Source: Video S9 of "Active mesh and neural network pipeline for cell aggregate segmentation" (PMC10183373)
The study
The authors build a 3D segmentation and tracking method that combines a neural network with deformable surface meshes, and test it on cultured mouse mammary gland organoids and on mouse embryonic stem cell aggregates.

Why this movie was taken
It displays the segmentation of one of six mammary organoids (Movie 3), grown in Matrigel from healthy glands, with no drug treatment described. Membranes carried tdTomato and DNA was stained with SiR-DNA; imaging was by dual-view oblique plane light-sheet microscopy every 11 min for 24 h. The frames show computed meshes, not raw fluorescence: solid volumes are nuclei (automated, then manually corrected and tracked), and wireframes are cell membranes (automated, uncorrected). Colours appear to tell cells apart; the paper gives no colour key. It is a single 3D view in which centroid motion is removed and the viewpoint follows solid rotation of the organoid, so what remains is relative motion. No clock or scale bar is visible; a nucleus is about 8 µm across.

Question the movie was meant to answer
Can individual cells and nuclei be followed through the recording, and what do their positions, shapes and number do over time?

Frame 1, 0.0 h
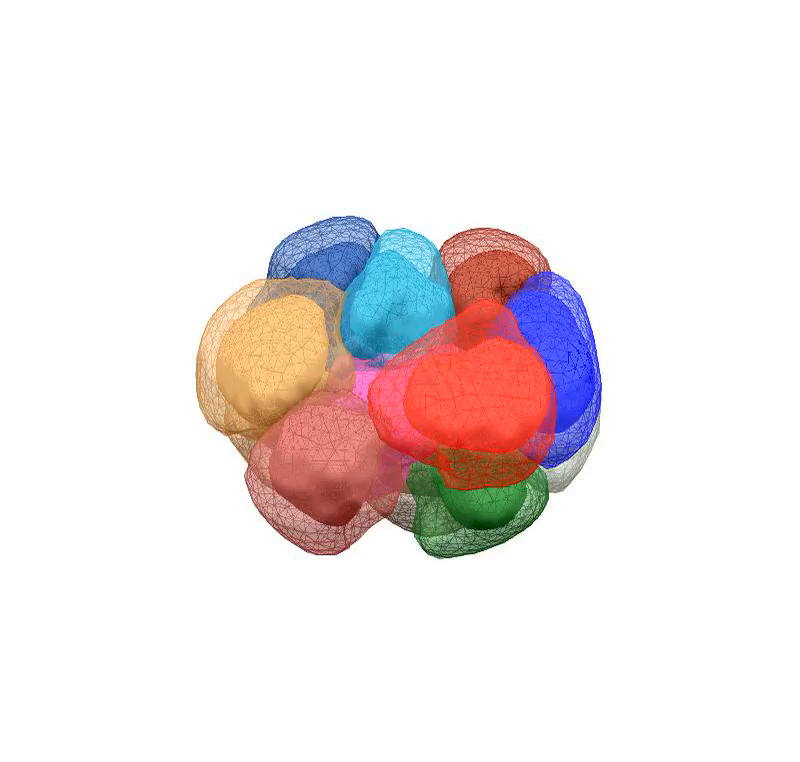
This is a young mammary epithelial organoid: a small cluster of gland cells held together by cell-cell adhesion and surrounded by Matrigel, which supplies basement-membrane proteins such as laminin for integrins to grip. In other work, such clusters proliferate, often rotate as a body, and can polarise around a central lumen. Here whole-body translation and solid rotation have been removed, so the recording will test what remains: whether cells exchange neighbours, change shape, divide or disappear over 24 h.

The cluster now holds roughly ten or eleven discernible cells, with others possibly hidden behind. Taking a nucleus as about 8 µm, it spans about 25 to 30 µm, only a few cells across. The cells fit closely together, bulging where they face the matrix and indenting where they meet neighbours, as expected of adherent, deformable cells sharing contacts. At least one cell lies deeper, glimpsed between the front cells; no lumen can be seen, though this outside view could hide one.

Each clearly exposed nucleus fills much of its cell and is ovoid, tapered or slightly dented, probably reflecting crowding. None forms a compact plate or a closely paired daughter set, so no division is evident. Membrane contours are uncorrected, making nuclei the safer guide to cell identity.

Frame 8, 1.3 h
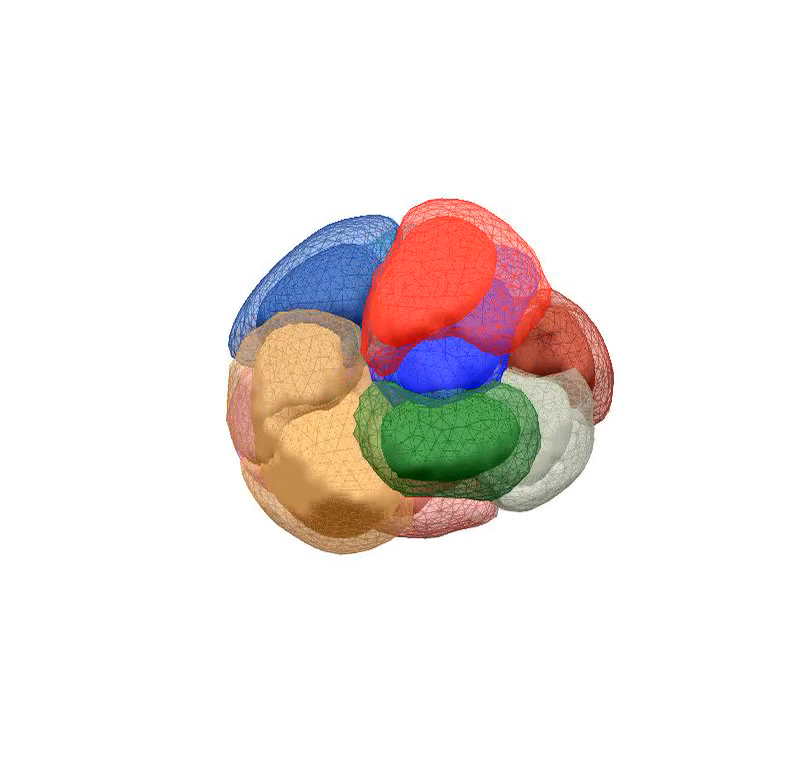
The cells are moving past one another and trading neighbours within about an hour, while the cluster stays compact. The large cell at the front moves about one nuclear width toward the upper pole, losing its exposed contact with the flank cell below it, which slips underneath and behind. Two cells from that flank sweep forward into the space, bringing one against the cell rising from the lower pole. From the opposite flank another cell slides inward, fastest at 0.5 to 0.7 h, and ends half buried beneath the former front cell. The cell between the upper-pole neighbours is carried out of sight. Exposed nuclei typically shift 1 to 2 µm per frame, taking a nucleus as 8 µm.

Cells converge on the front from both flanks, which one rigid turn cannot explain, though leftover rotation may add to it. Such speed probably reflects actomyosin-driven crawling, with cadherin contacts breaking and reforming; in other work, similar motility drives organoid rotation.

The two front-flank nuclei look alike but are not new daughters: the second cell was already partly visible behind the first. Nuclei change outline as they pass, probably from squeezing as well as viewing angle. No division or loss is evident.

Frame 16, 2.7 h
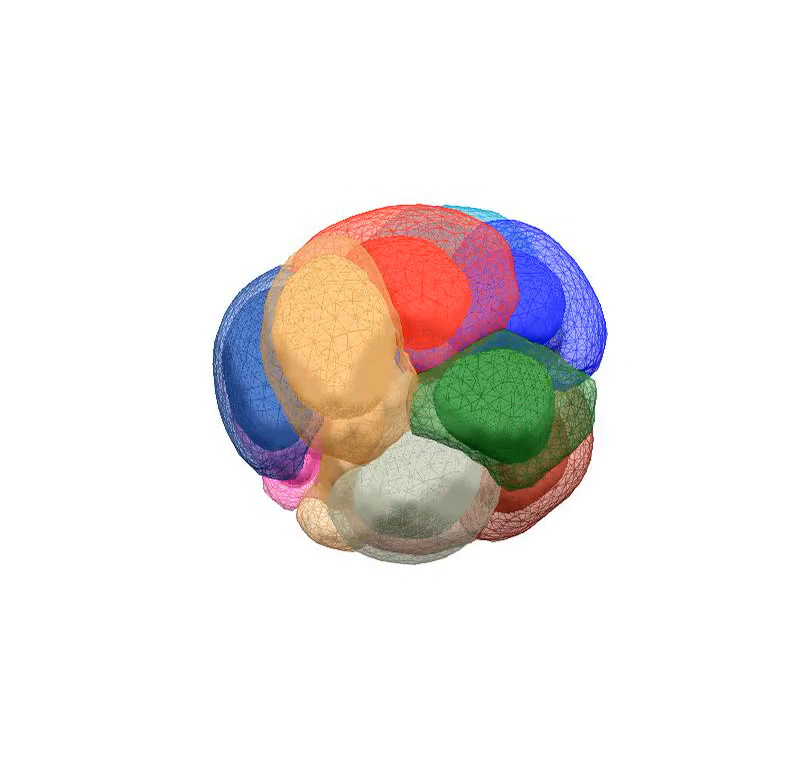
The neighbour exchange continues, and this time it appears to pass through a rosette-like arrangement. The cell half buried beneath the upper-pole cell slides out to its side by 1.8 h, leaving about six cells meeting around a small opening. A deeper cell shows there, so this is not evidence of a lumen. Tapered ends close the opening by 2.0 h. One of the paired front-flank cells then pushes into the junction and overlaps the upper-pole cell by 2.7 h, while its former partner falls behind. In other epithelia, shrinking and regrowing contacts resolve rosettes this way, driven by actomyosin; that is probable here.

Motion comes in two bursts: at 1.5 to 1.8 h, when the buried cell emerges, and at 2.2 to 2.7 h, when the lower-pole cell also swings to the front, moving about 3 µm in its last step. That shared upward shift may include uncorrected rotation, but the partners' reordering suggests true relative movement.

The trailing partner's nucleus looks narrow and lobed, perhaps squeezed, though overlap obscures it. No division or loss is evident.

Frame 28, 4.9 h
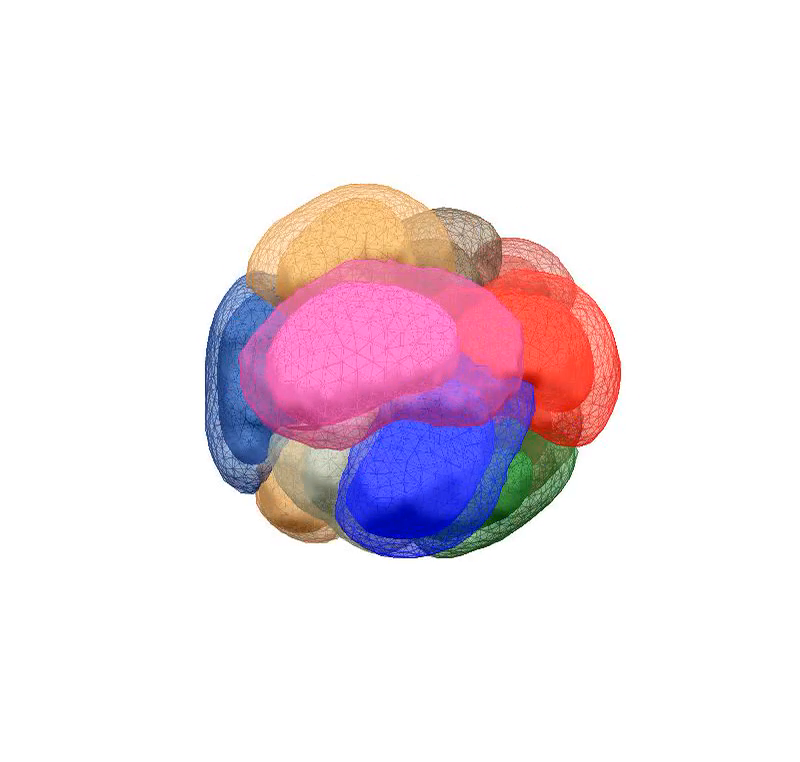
The organoid's cells are now replacing one another at the matrix-facing surface, with two cells converging on the front from opposite flanks. One wedges between the upper-pole cell and its flank neighbour by 3.1 h, displaces that neighbour sideways and then travels down over the lower-pole cell. The other, almost hidden at first, emerges from the opposite lower flank and occupies the front by 4.2 h. The former front cell ends at the upper pole, while the upper-pole cell swings to the flank, mostly after 4.5 h.

Several cells circulate in the same sense, so residual rotation may contribute, but one flank cell keeps its position and the convergence requires true rearrangement. Coordinated crawling on matrix and neighbours probably drives it.

The newly exposed cell broadens across its neighbours and its nucleus lengthens, perhaps by spreading, though viewing angle contributes. No nucleus divides visibly; cells that vanish or appear at the edges are most simply explained by concealment and re-exposure.

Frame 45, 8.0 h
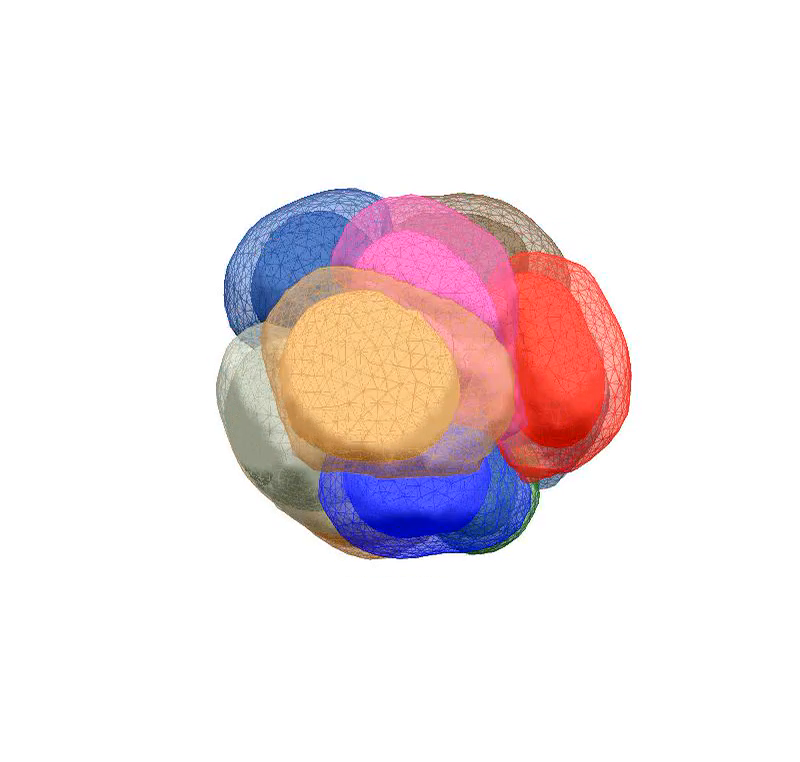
The organoid's cells make another neighbour exchange, and the cell that had been carried to the upper pole returns to the front. Between 4.9 and 6.0 h the front cell pivots and retreats toward the upper pole, giving up its contact with the cell emerging on the lower flank. The upper-pole cell slides down into that gap, touches the lower-pole cell by about 6.0 h and spreads across the front by 6.5 h. The lower-pole cell and one flank cell stay nearly in place, so residual rotation cannot explain the whole swap.

Rearrangement then slows until 7.5 h, perhaps because the new contacts are briefly stable. By 8.0 h the incoming cell extends over the displaced one toward the far flank cell, probably by protrusion and crawling.

The incoming nucleus tapers while wedged between neighbours, then appears rounder once exposed, consistent with reversible squeezing, although viewing angle contributes. The displaced nucleus narrows alongside it. No division or loss is evident.

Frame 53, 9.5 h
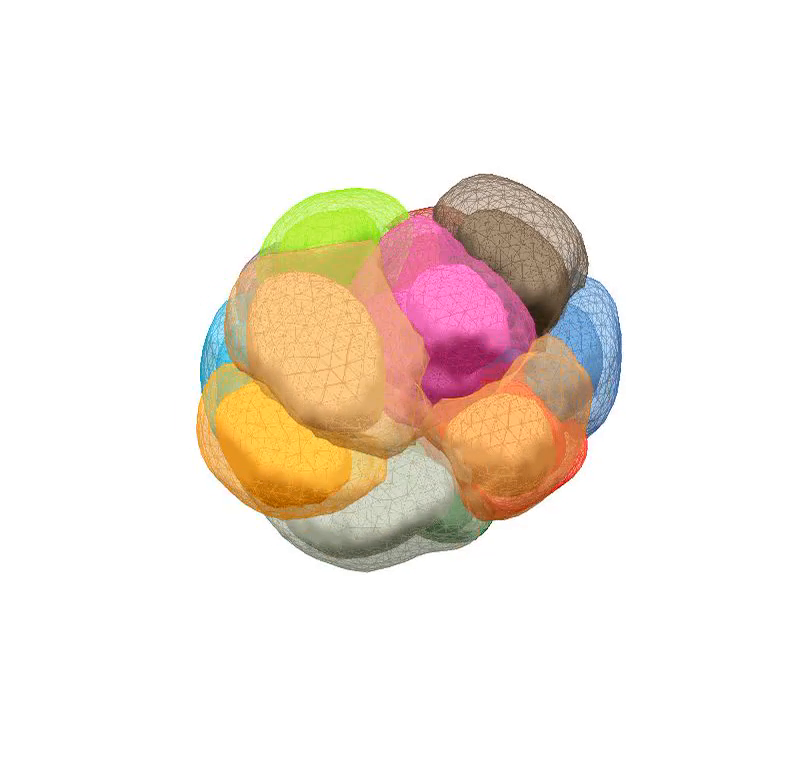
The organoid is now adding cells, the first evidence of proliferation here. Between 8.4 and 8.5 h the lower-pole cell gives way to two adjacent cells, each with its own membrane and nucleus, and both get new track identities, so division with nearly complete cytokinesis is the best reading. The frames catch no compact metaphase plate, which could pass between them. The upper-flank cell very probably divided slightly earlier, between 8.0 and 8.2 h: a newly identified cell occupies its place, with another beneath it, and seen from another side of the same organoid, two new touching cells replace a fully exposed parent in that one step.

The lower daughters do not stay together. By 8.9 h one pushes up over the neighbouring flank cell, largely covering it by 9.5 h, while its sister moves to the opposite flank. A cell from that flank travels into the gap at the lower pole, clear by 9.3 h. Motility and contact remodelling therefore probably disperse sisters soon after division. The front cell's nucleus ends narrower, perhaps from crowding, though viewing angle contributes.

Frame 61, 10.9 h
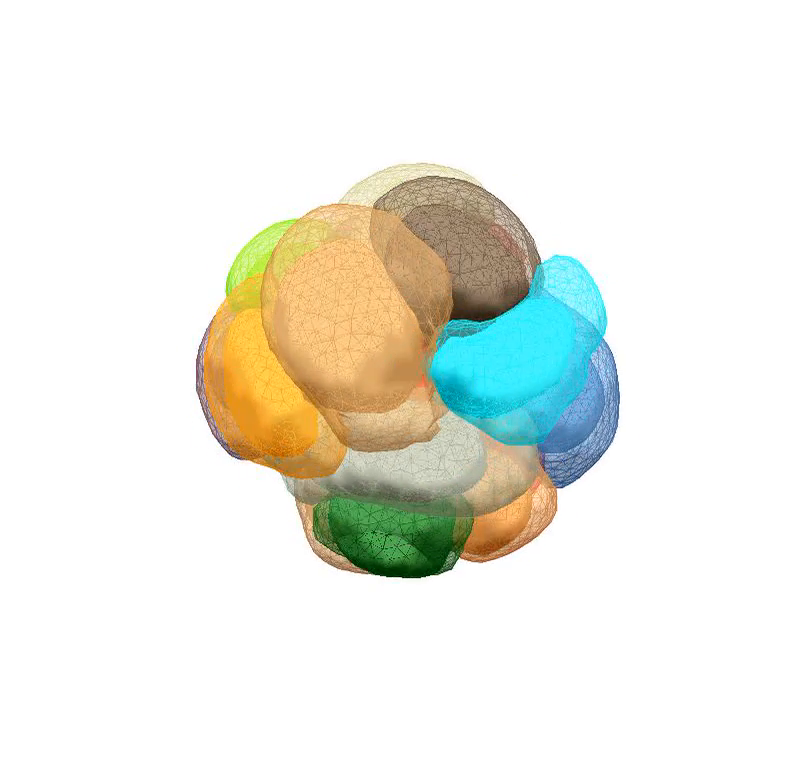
Another flank cell has probably divided, while the cells at the lower pole keep exchanging places. The cell between the front cell and the upper-flank cell narrows by 9.6 h, and by 9.8 h a newly prominent cell with a different identity occupies its place. Its nucleus, at first slim and bent, broadens by 10.9 h, as a daughter nucleus would when re-expanding after mitosis. No mitotic plate is visible. A possible sister is the newly identified cell that comes into view at the upper pole from about 10.4 h: seen from another side, it is first visible at 10.0 h, deep between neighbours of the vanished cell. A hidden cell surfacing as the old one sinks remains possible.

At the lower pole, a cell almost buried at 9.5 h emerges from beneath its neighbour and takes the matrix-facing position by 10.9 h. The displaced neighbour becomes sandwiched below the front cell, which climbs toward the upper pole mainly after 10.4 h. The daughter that had covered its flank neighbour retreats to the lower flank. The newcomer appears at the upper pole even as the front cell moves toward it, arguing against rigid rotation alone; active crawling and contact remodelling probably contribute.

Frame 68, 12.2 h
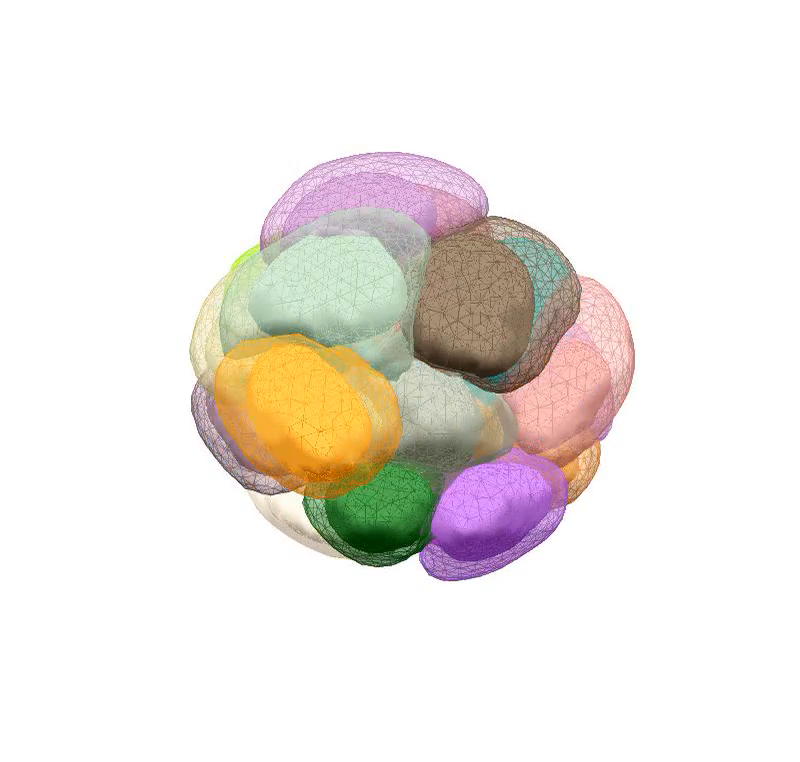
The organoid's front cell divides, the clearest division so far. By 11.3 h it has pulled in its lower extension and rounded over an enlarged-looking nucleus, as expected of mitotic rounding, and it is still one cell at 11.5 h. By 11.6 h two newly identified cells, each with its own nucleus and membrane, occupy its place, one in front and one at the upper pole. No metaphase plate is caught. The sisters still touch at 12.2 h, unlike the lower-pole pair that soon separated. The front sister's nucleus broadens, consistent with post-mitotic re-expansion, though viewing angle contributes.

Other cells divide at nearly the same time. A lower-flank cell bulges outward at 11.3 h, and by 11.5 h two touching new identities replace it. Seen from another side of the organoid, a rounded cell also gives way to two touching new ones by 11.6 h. About three divisions within half an hour suggest partly synchronous cycles, or chance in so small a group.

Around these additions, the neighbour beside the lower new cell narrows into a wedge at 11.6 to 11.8 h, then slips beneath it. The upper-flank cell advances over its neighbour, and the opposite flank cell spreads over the central one mainly after 12.0 h. Crowding and crawling probably both contribute.

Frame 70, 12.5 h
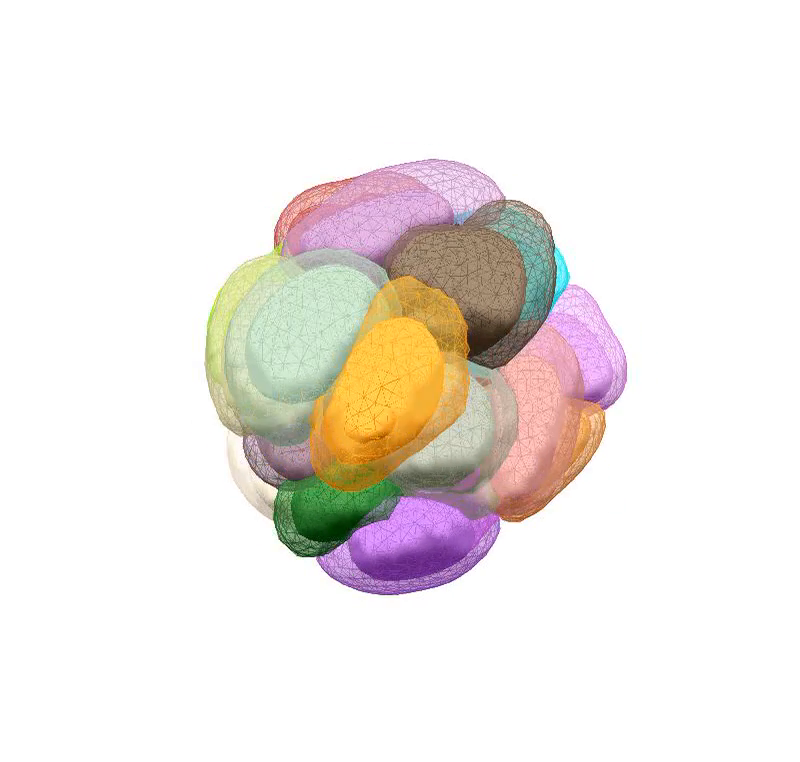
The flank cell already spreading over the central cell now crawls farther across the front and pushes in where the two cells above it meet. It advances in both steps, reaching that junction by 12.4 h and overlapping the far partner by 12.5 h. The near partner shifts down and outward, so its exposed contact with the central cell is lost or buried, an exchange resembling a T1 transition.

The moving cell's nucleus swings from one diagonal to the other, becoming rounder in view and then elongated along the new direction, with more cell body ahead of it than behind. That suggests a leading protrusion followed by the nucleus, probably driven by actomyosin and deformed by crowding, though viewing angle contributes.

At the lower pole, one cell slides across its neighbour, which is pushed outward and partly covered. Many peripheral cells shift in one rotational sense, so residual rotation may add, but the displaced upper cell moves against it. No division is evident; cells appearing at the margins are most simply re-exposed.

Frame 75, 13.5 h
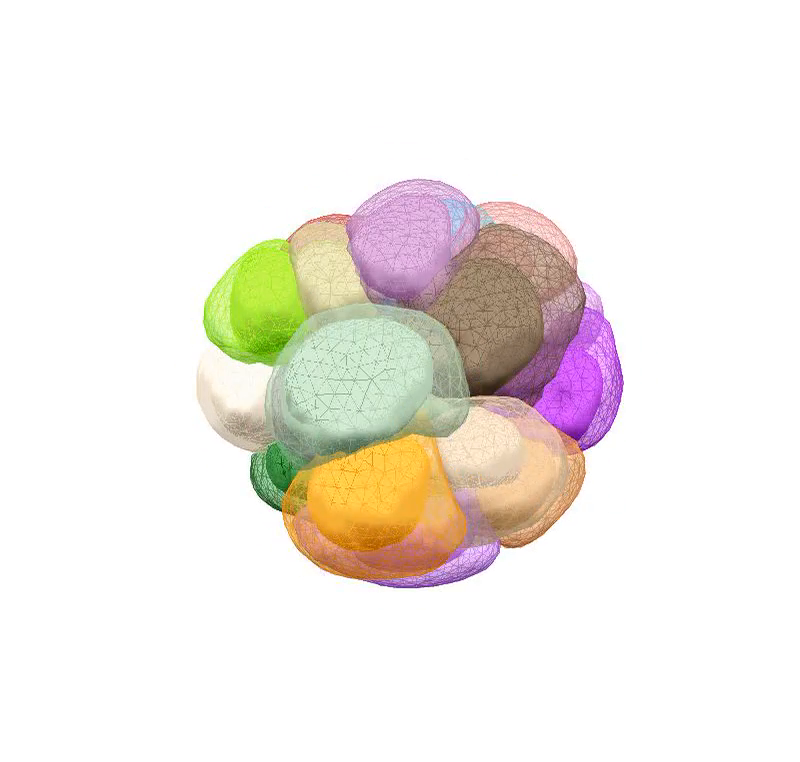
The flank cell that had pushed in between its upper neighbours now reverses: it extends over the central cell until 12.9 h, then travels down across the lower-pole cell. Its neighbour from the opposite flank wedges into the space it leaves and holds the front by 13.3 h. This breaks the contact between the retreating cell and the upper-flank cell, and by 13.5 h the incoming cell instead touches one newly exposed beside the lower pole, completing a T1-like exchange. On the far flank another cell moves toward the upper pole as the retreating cell descends, so rigid rotation alone fails; changing crawling direction and contact tension are probable drivers.

The incoming nucleus develops a narrow, lobed lower end at 12.7 to 13.1 h, then broadens in the open position, again suggesting reversible squeezing.

The central cell is buried by 13.1 h, and at 13.3 h a cell of different identity appears near its place. Division is possible, but a deeper cell surfacing fits equally well, and no mitotic figure or clear sister pair is visible.

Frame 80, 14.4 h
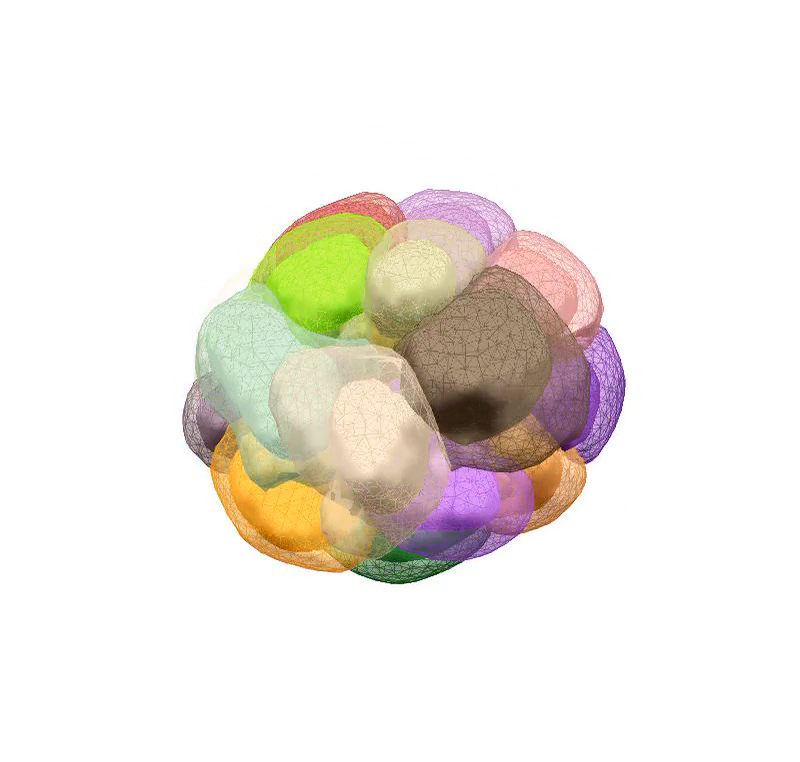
The cell newly exposed beside the lower pole now takes over the front, so even the recent T1-like exchange was short-lived. It uncovers itself from beneath its neighbours by 13.8 h and pushes upward by 14.0 h. It then overlaps the former front cell, which yields toward the opposite flank; most of that overlap develops after 14.0 h. The former front cell's contact with the upper-flank cell is lost by 13.8 h, and the incoming cell holds the space between them. Meanwhile a cell squeezed near the upper pole widens forward and covers part of its neighbour.

Many cells circulate in one sense, so residual rotation may contribute, but it cannot explain one cell climbing over another. Crawling on matrix and neighbours is the probable driver. The incoming cell's side lobes at 14.4 h could be protrusions, though uncorrected membrane meshes make their shape uncertain.

Its nucleus changes from elongated to round, then elongates along a new axis, while the displaced nucleus narrows; compression and viewing angle could both contribute. No division is evident on this face. On a side hidden here, seen in the companion view of the same organoid, a cell is swollen and rounded at 13.5 to 13.6 h and by 13.8 h its place holds cells with smaller nuclei, one newly identified, so proliferation probably continues out of sight.

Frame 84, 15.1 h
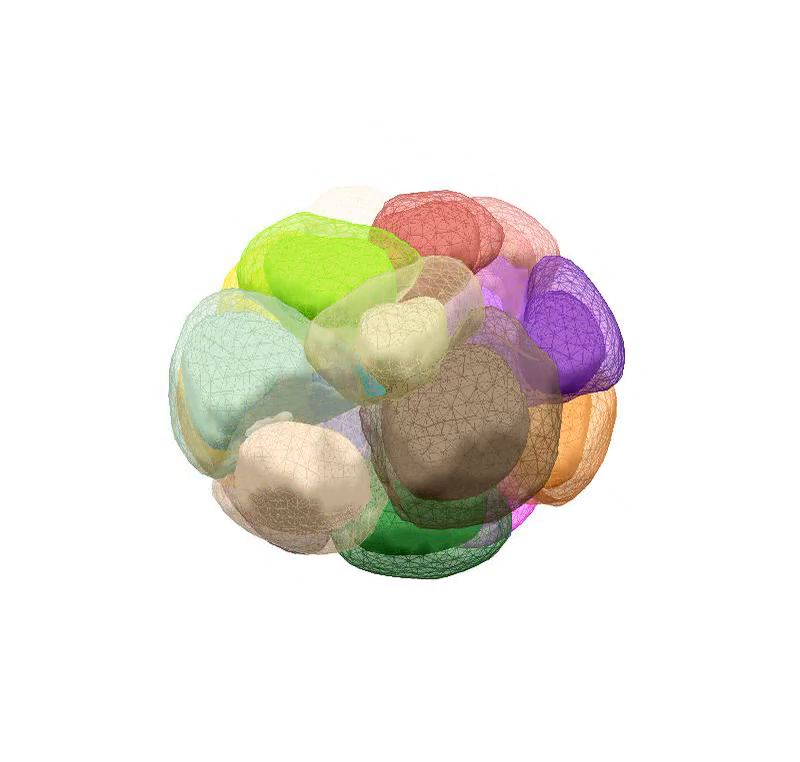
The cell that had taken over the front now gives it up, as its neighbour and an upper-pole cell close over the space. It loses its upper extension and travels to the lower flank by 14.9 h. The neighbour slides down over one lower-pole cell, hiding most of it by 14.9 h. The upper-flank cell briefly meets this neighbour, but the upper-pole cell wedges between them at 14.9 h and reaches the previously displaced flank cell by 15.1 h, a T1-like exchange.

Much of the front shifts downward, and one leftover rigid turn per frame could account for about half of the exposed nuclei's motion here, so residual rotation probably contributes. Yet the other lower-pole cell barely moves and the far-flank cell rises beside its descending neighbour, so crawling and contact remodelling probably act too.

The retreating nucleus looks crescent-shaped at 14.9 h, partly through overlap, then rounder. The displaced flank cell's nucleus broadens once uncovered, which fits reversible squeezing. No division is evident, and the disappearing upper-pole cell is probably just concealed.

